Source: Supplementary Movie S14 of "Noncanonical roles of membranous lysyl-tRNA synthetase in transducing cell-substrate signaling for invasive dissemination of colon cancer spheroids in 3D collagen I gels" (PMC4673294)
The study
The authors embed spheroids of human colon cancer cells in 3D collagen I gels (2 mg/ml), film them, and test what lysyl-tRNA synthetase (KRS) and its associated signalling do in cell behaviour there.

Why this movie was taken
It belongs to a drug-treatment set with a separate untreated control movie. It probably shows a parental HCT116 spheroid with 50 µM YH16899, a KRS inhibitor mixed in at embedding. Single panel, greyscale, no fluorescent marker described. Imaging began about 3 h after embedding. The printed clock runs from 00:00 to 001:00:00, read as days:hours:minutes (24 h). The stated frame interval ("every minute for 30 min") does not fit this clock; the true interval is unsure. Scale bar 40 µm.

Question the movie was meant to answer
How do the spheroid and the cells at its edge behave over time in collagen with the inhibitor present?

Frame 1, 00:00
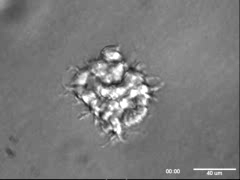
A cluster of colon cancer cells, probably HCT116, sits in a collagen I gel under two opposing demands: cell-cell adhesions hold it together, while edge cells can grip the matrix and pull themselves out. In epithelial tumour cells generally, cadherin junctions provide the cohesion; integrins bind collagen, signal through FAK, paxillin and ERK, and couple the matrix to actin, which pushes out protrusions and pulls on fibres. KRS normally charges tRNA with lysine, but other work shows that some of it reaches the plasma membrane, where it stabilises the 67-kDa laminin receptor and promotes migration. YH16899 was developed to block that partnership. If the drug is present here, the test is whether edge cells can still turn probing into sustained invasion.

At the start, about 3 h after embedding, the spheroid is compact, some 70–80 µm across, and its cells remain in contact. Its edge is already engaging the gel: fine spikes, up to roughly 10–15 µm long, radiate from several sides, densest at the flanks and the lower tip. They are probably actin-rich protrusions, although aligned collagen fibres could contribute. One rounded cell bulges from the top, still attached; whether it is leaving, dividing or simply loosely packed cannot be judged yet. No cell has clearly disseminated.

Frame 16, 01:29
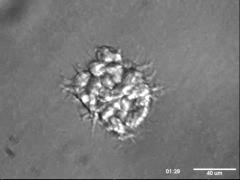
Edge cells keep probing the collagen without turning that into outward movement. Over about an hour and a half, individual spikes are replaced within half-hour steps: a branched set on the lower left flank lengthens and then largely withdraws, leaving one straight spike about 20 µm long, while the upper right flank sprouts new ones. This turnover makes actin-driven protrusions the better reading than fixed collagen fibres, although tugged fibres may still contribute. Cells probably extend them by actin polymerisation and lose them when integrin adhesions fail to mature, but neither is visible here.

The cluster itself barely changes size. Its cells shift against one another, with more distinct rounded outlines in the upper half, and the lower tip goes from tapered to blunter, so junctions seem to permit rearrangement while holding. The cell at the top broadens but stays attached, which so far argues against departure. If YH16899 is present, it has not abolished protrusion; whether it limits invasion needs the control.

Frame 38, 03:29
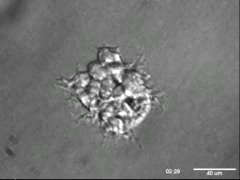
Edge cells are still reaching into the collagen without leaving; the printed clock now reads 02:29, so this is one hour of change. The straight lower-left spike has gone by 01:59, and short branched ones take its place. A cell on the left flank sends out a forked protrusion about 20 µm long by 01:59, then keeps a slightly shorter, thicker-based version as its edge tapers outward. That persistence suggests some grip on collagen, probably through integrins, though no fibre pulling is visible. The lower tip also gains a long, straight spike.

Inside, upper cells show smoother, clearer outlines, and a dark cleft opens between them, consistent with junctions rearranging or rounding under cortical tension. A dark hollow appears within the smooth-rimmed lower right part, where protrusions are sparse. It could be a gap, a small lumen or a vacuole, but a focus shift could also expose it. The top cell grows short spikes yet stays attached, and overall size holds.

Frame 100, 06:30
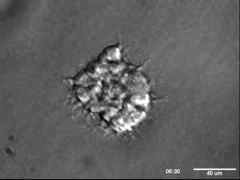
The spheroid is tightening into a more continuous outline, and its edge cells still do not turn probing into invasion. The printed clocks span four hours, 02:29 to 06:30. The notch between the top cell and the left flank fills in, and outlines of individual upper cells become harder to trace. Cell-cell contacts probably spread under cortical actomyosin tension, though a focus change could blur some borders.

Protrusions keep turning over. A lower-left spike reaches about 20 µm by 03:59, then is gone by 05:29. The forked left protrusion lasts past 03:59 but ends as a short stub, so its apparent grip did not become traction for exit. From 04:30 a pale, smooth-rimmed outline about 10 µm wide sits against the lower-left edge; it could be a bleb, a thin lamella or an out-of-focus cell.

The lower-right hollow shrinks and breaks up, leaving a narrow cleft, which argues against a stable lumen. The top cell, now pointed, remains attached. Cohesion still wins, but attributing that to YH16899 requires the control.

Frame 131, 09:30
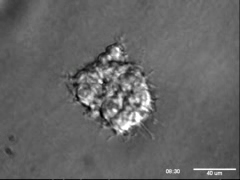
Edge cells are regrouping their contacts with each other while still failing to invade; the printed clock reads 08:30, so this covers two hours. By then the top cell has changed from a point into a rounded, lobed cap, with a small knob beside it and a darker boundary separating both from the main body. Local contraction may be squeezing them outward, but blebbing or early cell death could also make lobes. The cap remains attached, and its beaded outline shows that the earlier smoothing there was not lasting.

Protrusive activity shifts around the rim. The pale lower-left outline becomes angular by 07:29 and is gone by 08:00, favouring a transient bleb or lamella over a resident cell, though a focus change remains possible. Spikes thin out there, while the lower right flank, previously sparse, sends out straight ones nearly 20 µm long by 08:30.

A rounded outline about 20 µm wide emerges in the lower centre, probably through cell rearrangement or rounding. Overall size holds.

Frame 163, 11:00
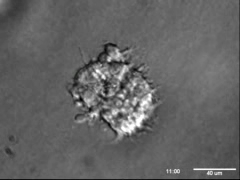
Edge cells make one of their stronger attempts to grip the collagen, then lose most of that reach; the printed clock runs from 08:30 to 11:00. On the lower left flank, one protrusion at 09:00 becomes a pair by 09:29, the longer nearly 30 µm. By 10:00 the longer one reaches about 33 µm while its partner shortens, and by 10:30 a single broader-based process of the same length remains. By 11:00 it has collapsed to a stalk with a rounded bulb about 10 µm long. Growth from one base for at least an hour and a half suggests integrin anchorage that lasts longer than a usual probe and then fails within one half-hour step. The bulb is probably slack membrane and cytoplasm gathering as the tip lets go, though a bleb or a swelling new pseudopod could look similar.

The top cap is drawn out by spikes at its corners at 09:00, then rounds up again and stays attached, which makes cell death less likely there. The lower right spikes have gone by 09:00, and shorter ones later crowd the right flank. The rounded lower-centre outline also dissolves, favouring transient rearrangement or a focus change. No cell leaves, so cohesion still holds.

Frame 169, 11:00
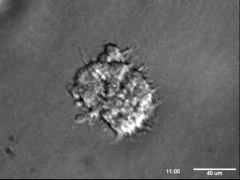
The spheroid shows no biological change here. The printed clock stays at 11:00, and the stalked bulb on the lower left flank, the two-lobed top cap and every spike on the right flank keep exactly the same form. This is most likely one recorded time point held over several movie frames, so the stillness does not mean that the edge cells stopped probing or that the drug froze their actin. Earlier half-hour steps replaced many spikes, and a real pause across the whole rim would be unusual.

The bulb's fate therefore remains open: the next time point must show whether it is drawn back, as expected for a released tip, or swells into a new pseudopod. The top cap is still attached and no cell has left.

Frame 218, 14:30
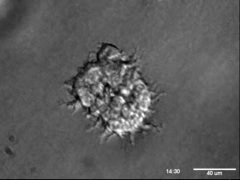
Edge cells have spread their probing around more of the rim, while the cluster rounds up instead of releasing anyone. The stalked bulb is gone by 11:30, replaced by a fan of short spikes, so it did not grow into a lasting pseudopod; a released tip being drawn back fits best. The left flank briefly bulges into rounded lobes at 11:30 and is smooth again by 12:00, probably a short-lived contraction or bleb.

That flank stays active: a pale, lamella-like sheet with a spike of a little over 20 µm at 12:30 gives way to a single straight spike of about 25 µm at 13:00, and that in turn to branched spikes by 13:30. By 14:30 branched protrusions also arm the lower pole and right flank, so local actin assembly and adhesion to collagen appear intact, though not converted into sustained traction.

Meanwhile the lower-left notch fills in and the top cap settles onto a broader base, suggesting that cell-cell contacts are spreading. A bead beside the cap from 12:30 to 14:00, perhaps a bleb, is gone by 14:30. Overall size holds.

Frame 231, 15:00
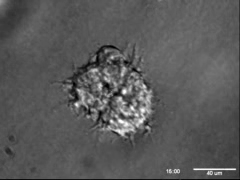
Edge cells redeploy their protrusions within one half-hour step, again without any cell leaving. The branched spikes on the right flank and lower left have mostly withdrawn, and the long one at the lower right is now a short hooked stub. Meanwhile straight spikes of roughly 15–20 µm have appeared beside the top cap and on the left flank. Actin assembly is evidently still vigorous, while most adhesions to collagen probably remain too short-lived to support traction. A spike at the lower pole does stay in place, so grip is not uniformly brief.

The top cap flattens into a smoother dome on a broad base, continuing its absorption into the cluster, probably as cell-cell contacts spread under cortical tension. Inside, the rounded cell outlines give way to a finer texture and a dark cleft crosses the centre. Cells may be repacking along a junctional seam, but a focus shift could produce the same change. Overall size holds.

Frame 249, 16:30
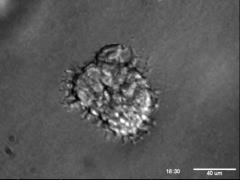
The top cell turns a protrusion into spreading, though along the cluster rather than out into the gel. By 15:30 it has narrowed and put out a spike at its right corner. That process broadens and leans right at 16:00, and by 16:30 the cap has widened to about 34 µm on that side. Such a sequence fits actin-driven extension that gains enough adhesion for the cell body to follow, although a second cell coming into view could also widen the cap. A dark boundary again separates it from the main body, so my reading that it was being absorbed was premature; it remains attached.

Elsewhere, edge cells extend long, curved processes of about 20–25 µm from the upper right and lower right at 16:00, then replace them by 16:30 with short bristles around much of the rim. Grip there is still brief. The central cleft persists while changing shape, favouring a real seam between repacking cells over a focus shift alone. No cell leaves.

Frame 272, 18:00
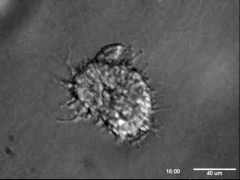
Edge cells switch from short bristles to fewer, longer probes, still without following them into the collagen. Short spikes and forks at 17:00 give way by 18:00 to a thin branched process of about 20 µm on the upper left, a curved one with roughly 25 µm free of the cluster at the lower left, and a straight one of about 15 µm on the right. A lower-left spike lengthens to nearly 25 µm between 17:00 and 17:30, and the later curved process leaves the same patch of rim at another angle, so it may be a replacement from one active site. Their thinness suggests bundled actin with little cell body behind it; some tips may be gripping fibres, though no pulling is visible.

The top cell's right side stays broad through 17:30, then loses its smooth rim and becomes ragged with a long spike, so its spreading has stalled or partly reversed. It remains attached.

The central cleft narrows, opens into a small pocket and lengthens again in the same place, which further supports a real gap between repacking cells. The flanking cells stay packed, but the outline, short bristles included, now covers roughly 15% more area than in the first hours, so the cluster is slowly enlarging or flattening.

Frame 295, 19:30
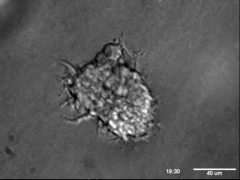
Edge cells on the left are now building thicker, longer-lasting processes, a shift from mostly brief probing, although no cell body follows. On the upper left, the thin branches give way by 18:30 to a curved process that lengthens at 19:00 and is still there, broad-based and about 20–25 µm long, at 19:30. On the lower left, the thin curved process is replaced by 18:30 with a thicker, forked one of about 20 µm from the same patch of rim; it simplifies at 19:00 and reaches about 25 µm or slightly more by 19:30. Actin assembly there is probably backed by adhesions that hold for longer, but no collagen displacement shows that they pull. The long right-hand spike, by contrast, is mostly gone by 18:30.

The top cell draws to a spiky right corner, then narrows into rounded lobes while the corner spikes persist. Its spreading has therefore reversed, probably through contraction, though it remains attached.

The central cleft loses its clear form by 19:00, and rounded outlines appear beside it. Repacking may have closed the gap, but a focus change could also hide it. The outline keeps creeping outward, to roughly a fifth more area than in the first hours.

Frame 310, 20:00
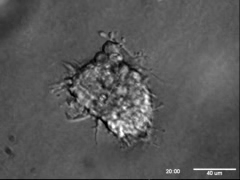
Edge cells on the lower left now spread a broader extension into the collagen, while other contacts turn over. Where a thin process stood at 19:30, an irregular, sheet-like area about 20 µm across now fills the space beside the flank, its lower margin still tracing a similar path. Branched actin assembly may have filled in along that process to make a lamella, though several overlapping protrusions or a bleb could look alike. No cell body has followed it.

The upper-left process shortens to about 15–18 µm but keeps its base, now with a second spike beside it, so its foothold outlasts the changes at its tip. Finger-like protrusions reach from the left flank, a straight spike of about 20 µm from the lower left, and thin ones from the right.

The top cell region divides into clearer rounded lobes, with knob-ended processes above it; these may be retracting tips or small blebs. It stays attached. Inside, a small ring-like outline and straighter boundaries appear, through repacking or a focus change.

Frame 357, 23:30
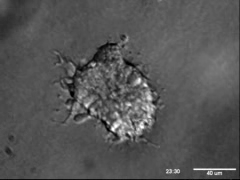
Edge cells on the left hold onto the collagen longer than before, yet after almost a full day none has invaded. The lower-left sheet is gone by 20:30, so it was only a brief spread; along its lower margin a thick process remains, about 25 µm long through 21:30, shortens by 22:00, lengthens again by 23:00 and ends as a blunt club. That cycle suggests its tip repeatedly gains and loses grip while its base stays anchored. The upper-left process also keeps its base at every step: it lengthens with a thin tip by 22:00, branches after that, and by 23:30 is broad-based and about 25 µm long. Cytoplasm may be entering it, but no cell body follows.

The top lobes merge into a smoother dome, probably as contacts spread, while a knob at its corner persists from about 20:30. Specks beside the dome could be shed membrane or process tips crossing the focal plane. The outline now covers about a quarter more area than in the first hours, so the cluster enlarges while staying whole: protrusion continues and cohesion prevails, but whether YH16899 causes that still needs the control.

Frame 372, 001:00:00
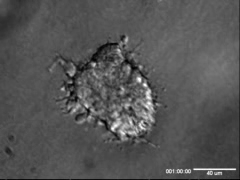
Edge cells end the day with their grip on collagen divided: some contacts hold while others are pulled back. In the last half hour the upper-left process keeps its base and length, but its forked tip becomes a sharply bent arm and its base rounds to about 10 µm. Cytoplasm may be collecting behind an anchored tip, though a bleb could look similar. The lower-left club shortens from about 16 to 13 µm and rounds, as expected if its tip has let go. The thin, hooked process beside it gives way to dense bristles, while new spikes rise beside the top cap. A spike at the lower pole stays in place.

Interior outlines shift again, through repacking or a focus change, while the cap and its knob remain attached. Over 24 h the cells kept assembling protrusions, and none visibly left. If YH16899 is present, that would fit a block between adhesion and sustained traction rather than in protrusion itself, but only the untreated control can test it.

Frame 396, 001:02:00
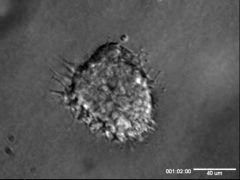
Edge cells give up their longest-held anchor on the upper left and redistribute their probing, with still no cell leaving. The clock now passes 24 h, so my last note was not the endpoint. The bulb-based upper-left process straightens by 25:00 to nearly 30 µm and holds through 25:30. That makes a simple bleb less likely and suggests cytoplasm had entered an anchored extension. By 26:00 it is gone, and separate thin spikes of about 12–30 µm line that flank, probably new actin bundles or remnants of the old extension.

Beside the top cap, a fan with a curved spike at 24:30 becomes a rounded lobe by 25:00; by 25:30 a straight strand about 20 µm long spans the notch, perhaps one cell reaching along its neighbour. The lower-left club shrinks after 25:00 and merges into a knobbly margin as the flank fills out, fitting retraction and repacking. The top knob now looks spherical and barely connected, so it could be a stalked bleb or a fragment being shed.

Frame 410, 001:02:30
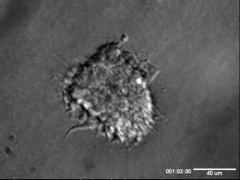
Edge cells replace the left-flank spikes with broader, lobed margins and commit one strong process to the collagen at the lower left, all within one half-hour step. A curved, tapered extension nearly 30 µm long now reaches out where the rim was only knobbly. Its thick base suggests bundled actin with some cytoplasm behind it and perhaps integrin grip toward the tip, but no cell body has followed.

On the upper left, most spikes have withdrawn or faded and rounded lobes swell outward between their former bases. Cortex may be advancing as protrusions are drawn in, though blebbing or a focus change could look similar. On the upper right, a straight rod about 12 µm long borders a pale, angular patch, possibly a thin lamella held at its edge, while the bristles at the lower right thin out.

The top knob now shows a distinct stalk, so it was not being shed at my last note. No cell leaves.

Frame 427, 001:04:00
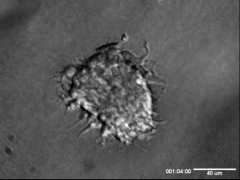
Edge cells fail to hold the strong lower-left anchor, so I was wrong to call it a commitment to the collagen. The curved process collapses by 27:00 into a short, triangular sheet. By 27:30 a straighter, broad-based extension of about 20 µm has grown there, and by 28:00 it is shorter, with a thin spike beside it. Actin is probably reassembling repeatedly at one active patch of edge while each tip's adhesions turn over.

On the upper left, a rounded lobe is present from 27:00, shrinks somewhat by 27:30, and by 28:00 lies within a broader bulge edged with fine bristles. Its hour-long presence makes a single short-lived bleb less likely; a cell edge pushing outward fits better, though a focus change could alter its apparent size.

The upper right, lined by short spikes at 27:30, gains a wavy process about 20 µm long by 28:00, with a straight spike below. The stalked top knob stays attached, overall size holds, and no cell leaves.

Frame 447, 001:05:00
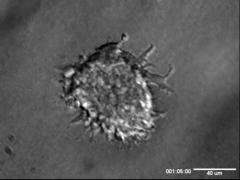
Edge cells shift their strongest reach from the left side of the cluster to the right. On the upper right, the wavy process gives way to a tuft of short spikes by 28:30, and by 29:00 to a thick, straight process of about 20 µm. Below it, a curved edge stands roughly 10 µm off the flank at 28:30, with a spike at its upper end; by 29:00 that edge lies about 15–20 µm out and its two corners extend as diverging arms, the tips roughly 25 µm from the cluster. An advancing thin lamella whose corners find collagen to grip would produce this, with actin assembling fastest at the two tips, though two overlapping processes could look the same.

The lower-left extension is still there at 28:30 but gone by 29:00, leaving a short triangular process and bristles along a knobbly margin. The upper-left bulge also narrows to a compact lobe, so the outward push I favoured there was not sustained; contraction or a focus change could account for it.

The stalked knob stays attached, the cluster's size changes little over this hour, and no cell body follows the new extensions.

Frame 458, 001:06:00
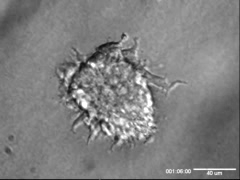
Edge cells on the right hold one contact with the collagen long enough to extend it, giving one of the farthest reaches so far. The forked process keeps its two arms and the sheet between them through 29:30. By 30:00 two strands lead to a bent tip segment, which lies roughly 35 µm from the nearest cluster edge. The fork's persistence favours a single anchored extension over chance overlap, with new actin probably growing from one arm. The tip's link to the strands is faint, so it could instead be a thinning process about to break.

Grip elsewhere is briefer. The thick upper-right process shrinks by 29:30, and a spike-edged sheet rises beside the stalked knob by 30:00. Lower-left processes give way to a small rounded lobe, then thicker curved ones of about 20 µm, while the upper-left flank broadens into a lobed sheet.

An oval outline inside at 29:30 is lost by 30:00, through repacking or a focus change. The knob stays attached, and no cell body follows.

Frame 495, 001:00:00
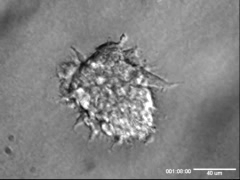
Edge cells almost stop remodelling their protrusions, unlike in the earlier half-hour steps. The printed clock now reads 001:08:00, so this covers 30:00 to 32:00. The upper-left spike, the hooked lower-left process and the lobed left flank keep their bases and nearly all of their shape, while the spike-edged sheet beside the knob only loses its tall spike. The whole rim changes less over these two hours than it usually did in thirty minutes. The slowdown starts as the background suddenly brightens, and the companion movies that are probably the untreated control and the MEK-inhibitor treatment slow at the same clock time. Cooling, another change in conditions or a shorter true interval is therefore likelier than a drug effect or adhesions that suddenly became stable.

The long right-hand process draws back by about 5 µm, mostly by 30:30. Its bend then straightens until both strands converge on one thin point about 30 µm beyond the rim. That weakens my suggestion that it was about to break. Actomyosin pulling against a gripped tip could straighten it, but so could slack being taken up during retraction, and no collagen movement is visible.

By 32:00 a dark seam runs from the lower strand's base into the cluster, where rounded outlines become clearer. The cell behind the strand may be straining its junctions, but a focus change could look similar. The knob stays attached, and no cell body follows.

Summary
Cell-cell adhesion held this spheroid together while its edge cells repeatedly tested the collagen, probably through actin assembly and integrin grip. At 00:00, fine spikes already surrounded a compact cluster with one bulging top cell. Up to about 18:00, most protrusions were replaced within half-hour steps, although a lower-left process grew to about 33 µm between 09:00 and 10:30 before it collapsed. The top cell stayed attached, alternately spreading and rounding, and had largely merged into the outline by 26:00. From about 18:30, two sites on the left kept a process for hours while the tips came and went: the lower left until about 25:00, the upper left until 25:30. From 28:30 a sheet with two arms grew on the right and reached about 35 µm at 30:00. After 30:00 almost all remodelling stopped, probably because conditions or the true sampling interval changed. No cell visibly left.

The cluster kept its projected area for about 14 h, then enlarged by roughly a third to two-fifths by 29:00, as the diamond-shaped outline became a fuller oval.

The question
This movie answers the question partly. It shows a cohesive spheroid whose edge cells keep protruding without visible dissemination: compare 00:00, 10:00, 18:00, 25:00 and 30:00. A companion movie, probably the untreated HCT116 control by file order, behaves differently: a cell body emerges at its rim by about 10:00, three cells stand outside by 13:30, and they have separated by 16:30. The probable MEK-inhibitor companion, like this one, shows a cluster that bristles without obvious cell escape in the times sampled. If YH16899 is present here, protrusion is not abolished, and a block between gripping the matrix and the cell body following would fit. One spheroid per condition cannot establish that. The control cluster is larger, about 140 by 110 µm, and has neighbours close by; treatment identity is inferred; nothing reports KRS, integrin or ERK activity; and escape outside the focal plane could be missed.

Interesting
1. Two rim sites on the left held processes for about six to seven hours (18:30–25:30), much longer than most spikes, yet no cell followed. Local matrix remodelling, a particular cell with stable adhesions or falling drug activity could explain this. I am fairly sure of the persistence, not of its cause. Replenish the drug, compare process lifetimes with controls, and image paxillin with collagen reflection.

2. Protrusions nearly froze after 30:00, when the background brightened, and the companion movies slowed at the same time. I am sure of the slowdown and fairly sure it is not drug-specific; cooling or a shorter true interval would both fit. So the persistence of the right-hand process from 30:00 to 32:00 cannot count as stronger adhesion. Acquisition and temperature logs would settle it.

3. The cluster's projected area grew mainly after about 15:00 while its outline filled in. Division, flattening, cell rearrangement or a denser fringe of protrusions could contribute. I am fairly sure of the enlargement, but its exact size depends on focus and on how the fringe is counted. Volumetric imaging with nuclear and E-cadherin labels would separate these.

4. The knob at the top cap persisted for over 11 h (20:30–32:00), alternating between a bead on a thin link and a stalked tip. That is long for an ordinary bleb; it could be an anchored process tip or a forming vesicle. Membrane, actin and annexin V labels would help distinguish an actin-supported tip from a dying fragment.

